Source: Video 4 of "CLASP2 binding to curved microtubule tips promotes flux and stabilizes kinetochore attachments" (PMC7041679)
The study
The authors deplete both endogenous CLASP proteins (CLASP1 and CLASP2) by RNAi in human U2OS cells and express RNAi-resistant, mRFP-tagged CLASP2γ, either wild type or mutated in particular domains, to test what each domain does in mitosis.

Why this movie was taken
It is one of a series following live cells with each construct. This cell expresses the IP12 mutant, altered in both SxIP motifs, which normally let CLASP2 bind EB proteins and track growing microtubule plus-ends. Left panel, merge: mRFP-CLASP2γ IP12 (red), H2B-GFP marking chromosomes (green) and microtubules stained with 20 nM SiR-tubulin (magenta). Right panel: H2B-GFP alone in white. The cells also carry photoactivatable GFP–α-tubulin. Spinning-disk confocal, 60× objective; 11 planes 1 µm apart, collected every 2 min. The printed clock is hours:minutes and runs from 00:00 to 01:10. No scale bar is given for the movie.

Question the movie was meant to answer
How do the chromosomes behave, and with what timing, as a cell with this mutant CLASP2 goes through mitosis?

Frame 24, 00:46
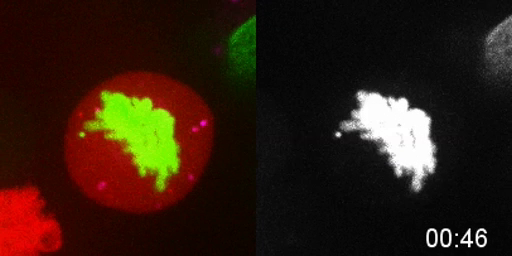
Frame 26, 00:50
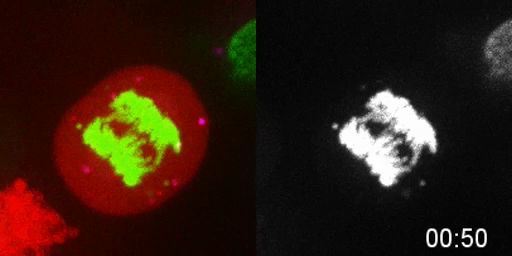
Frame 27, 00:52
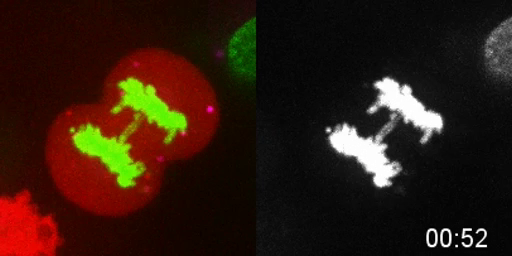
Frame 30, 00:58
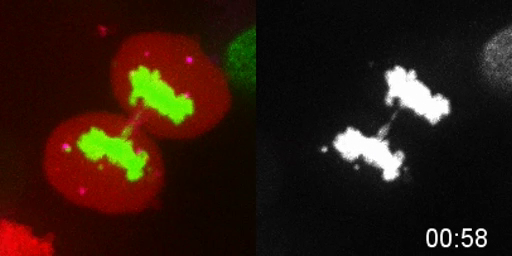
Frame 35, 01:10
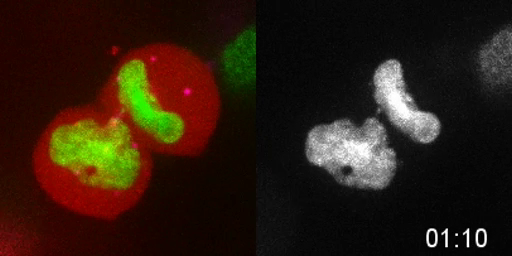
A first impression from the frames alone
A chromatin strand spans anaphase and thins lopsidedly, keeping a thick cone on one daughter and a thread to the other. Seen: among the strands at 00:50, one remains at 00:52 about as thick as a chromosome arm. By 00:58 it is a cone rooted in one set and a fine thread toward the other, and at 01:06 the cone merges into a nuclear protrusion pointing at the neck. The rest of the two sets separates cleanly. Inference: the lopsided stretching suggests the chromatin near one daughter keeps its compaction while the other end yields. This would fit a late-resolving arm pair, or a merotelic chromatid whose arm is caught, rather than a uniformly catenated bridge. CLASPs are known to act at kinetochore plus-ends, so a fidelity cost of poor EB binding is possible even though timing looks nearly rescued. One cell cannot show it.

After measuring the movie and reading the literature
A lopsided chromatin bridge between dividing daughter nuclei
As this one cell divides, a strand of DNA stays strung between the two new nuclei and fades unevenly, an ordinary chromosome bridge that the authors themselves already point out.

When sister chromosomes fail to part cleanly, a strand of chromatin is left spanning the two daughters. That is what this one cell shows. What caused it could not be tested: no centromere or ultrafine-bridge marker and no single planes exist here.

Several strands cross the gap at 00:50; from 00:52 one remains, joined to both chromosome sets in 8 of 8 frames to 01:06. It is real: unsaturated and well above background, where the same measurement finds an empty gap in the wild-type rescue.

The thinning is lopsided, as first described. The lower-left half carries about as much chromatin as the upper-right at 00:52, about three times as much at 00:56-01:00, and less by 01:06. Hand-placed ends agree in 12 of 12 comparisons for 00:54-01:00, but suggest some unevenness already at 00:52. The late reversal is partly because the swelling lower-left nucleus overruns the cone. For three frames, 00:58-01:02, a dip near the tubulin midzone parts the cone from a faint bead; before and after, the thinnest point lies elsewhere.

The mechanical reading cannot be decided. The strand lengthens only from 00:52 to 00:54; later it loses about 70% of its mid-strand signal at a flat or shrinking length, with a steady neighbouring nucleus. Withdrawal, engulfment, decondensation or histone loss would all do this, as would a compaction difference; the moving nuclear edge inflates the loss. Two parallel ridges, in one frame only, weakly suit a sister pair. I infer an entangled or fused pair as likeliest, with a merotelic chromatid or overlapping arms as live rivals.

The bridge is not news. The legend names it, Fig. 5A prints this cell, and Fig. 5D counts bridges: by eye about a fifth of 33 IP12 cells and none of 28 wild-type rescue cells. Depleted parental cells also have bridges, about 16% of 12, so poor EB binding is not a specific cause. Timing is not nearly rescued across the group either.

Of five other movies, three show some strand: V10, V9 and V5; none keeps a one-sided cone. Non-uniform stretching and weakened histone signal are known for induced bridges, and unequal k-fibres are known to send bridged chromosomes to one daughter. What is left unreported is the profile of one strand in one cell, too little for a new claim.

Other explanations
1. Merotelic chromatid with its arm caught. For: lagging chromosomes are the commoner error after CLASP loss (Fig. 5D) and one end is heavier. Against: no discrete laggard seen and the strand joins both masses. Untestable without a centromere marker. About 0.2.
2. Two overlapping arms in projection. For: two ridges at 00:52, the later dip. Against: signal in the dip (47-117 units) exceeds the empty wild-type gap (4-11), and the strand stays collinear for 14 min. Single planes not available. About 0.1.
3. Regional compaction difference, as first inferred. This is about the thinning, not the origin, and could accompany any of the above. The rise to a ratio of 3 is compatible; withdrawal, decondensation, histone loss and the moving nuclear edge are equally so. Cannot be told apart here.
4. Artefact (bleaching, tubulin bleed-through, clipping). Against: steady neighbour, unsaturated strand, blank wild-type gap despite a brighter SiR midzone. Below 0.03.

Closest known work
Nearest: PMC7041679 (source, opened in part): same cell, bridge named and bridge frequency plotted. Left as new: only the profile along one strand.
PMC7347108 (opened, passages): bridges stretch non-uniformly before breaking, taut and slack segments in 23 of 25 cases, and histone reporters are compromised by stretching. Same: uneven thinning, H2B signal loss. Differs: interphase, induced bridges, GFP-BAF, breakage.
PMC4718638 (opened, passages): anaphase bridges keep kinetochore attachment at both ends, rarely break, and unequal k-fibres can send a bridged chromosome to one daughter. Same: asymmetric outcome. Differs: other cell types, kinetochores marked, no CLASP manipulation.
PMC9700735 (opened, passages): PICH unwraps and slides nucleosomes under tension in vitro; no lopsided cell bridges.
PMC5813243 (opened, passages): sister intertwining with chromatid rupture and bridging, spontaneous in about 7% in U2OS; largely by chromosome analysis, not this live time course.

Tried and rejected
Wedge-shaped gap binning mixed nuclear edges with the strand and was dropped for strand mass. First strip script failed, corrected in a check. Hand-ended strip covered frames 27-31 and then stopped on an error; not rerun. V10's thinner bridge gives ratios 0.5, 1.9, 2.1 in successive frames, so one-sidedness can flip in this measure. Continuous stretching as the cause of later thinning was not supported by strand length, but the moving nuclear edge keeps this from being a clean refutation. Not runnable: single planes, centromere marker, PICH/BLM, more IP12 cells.

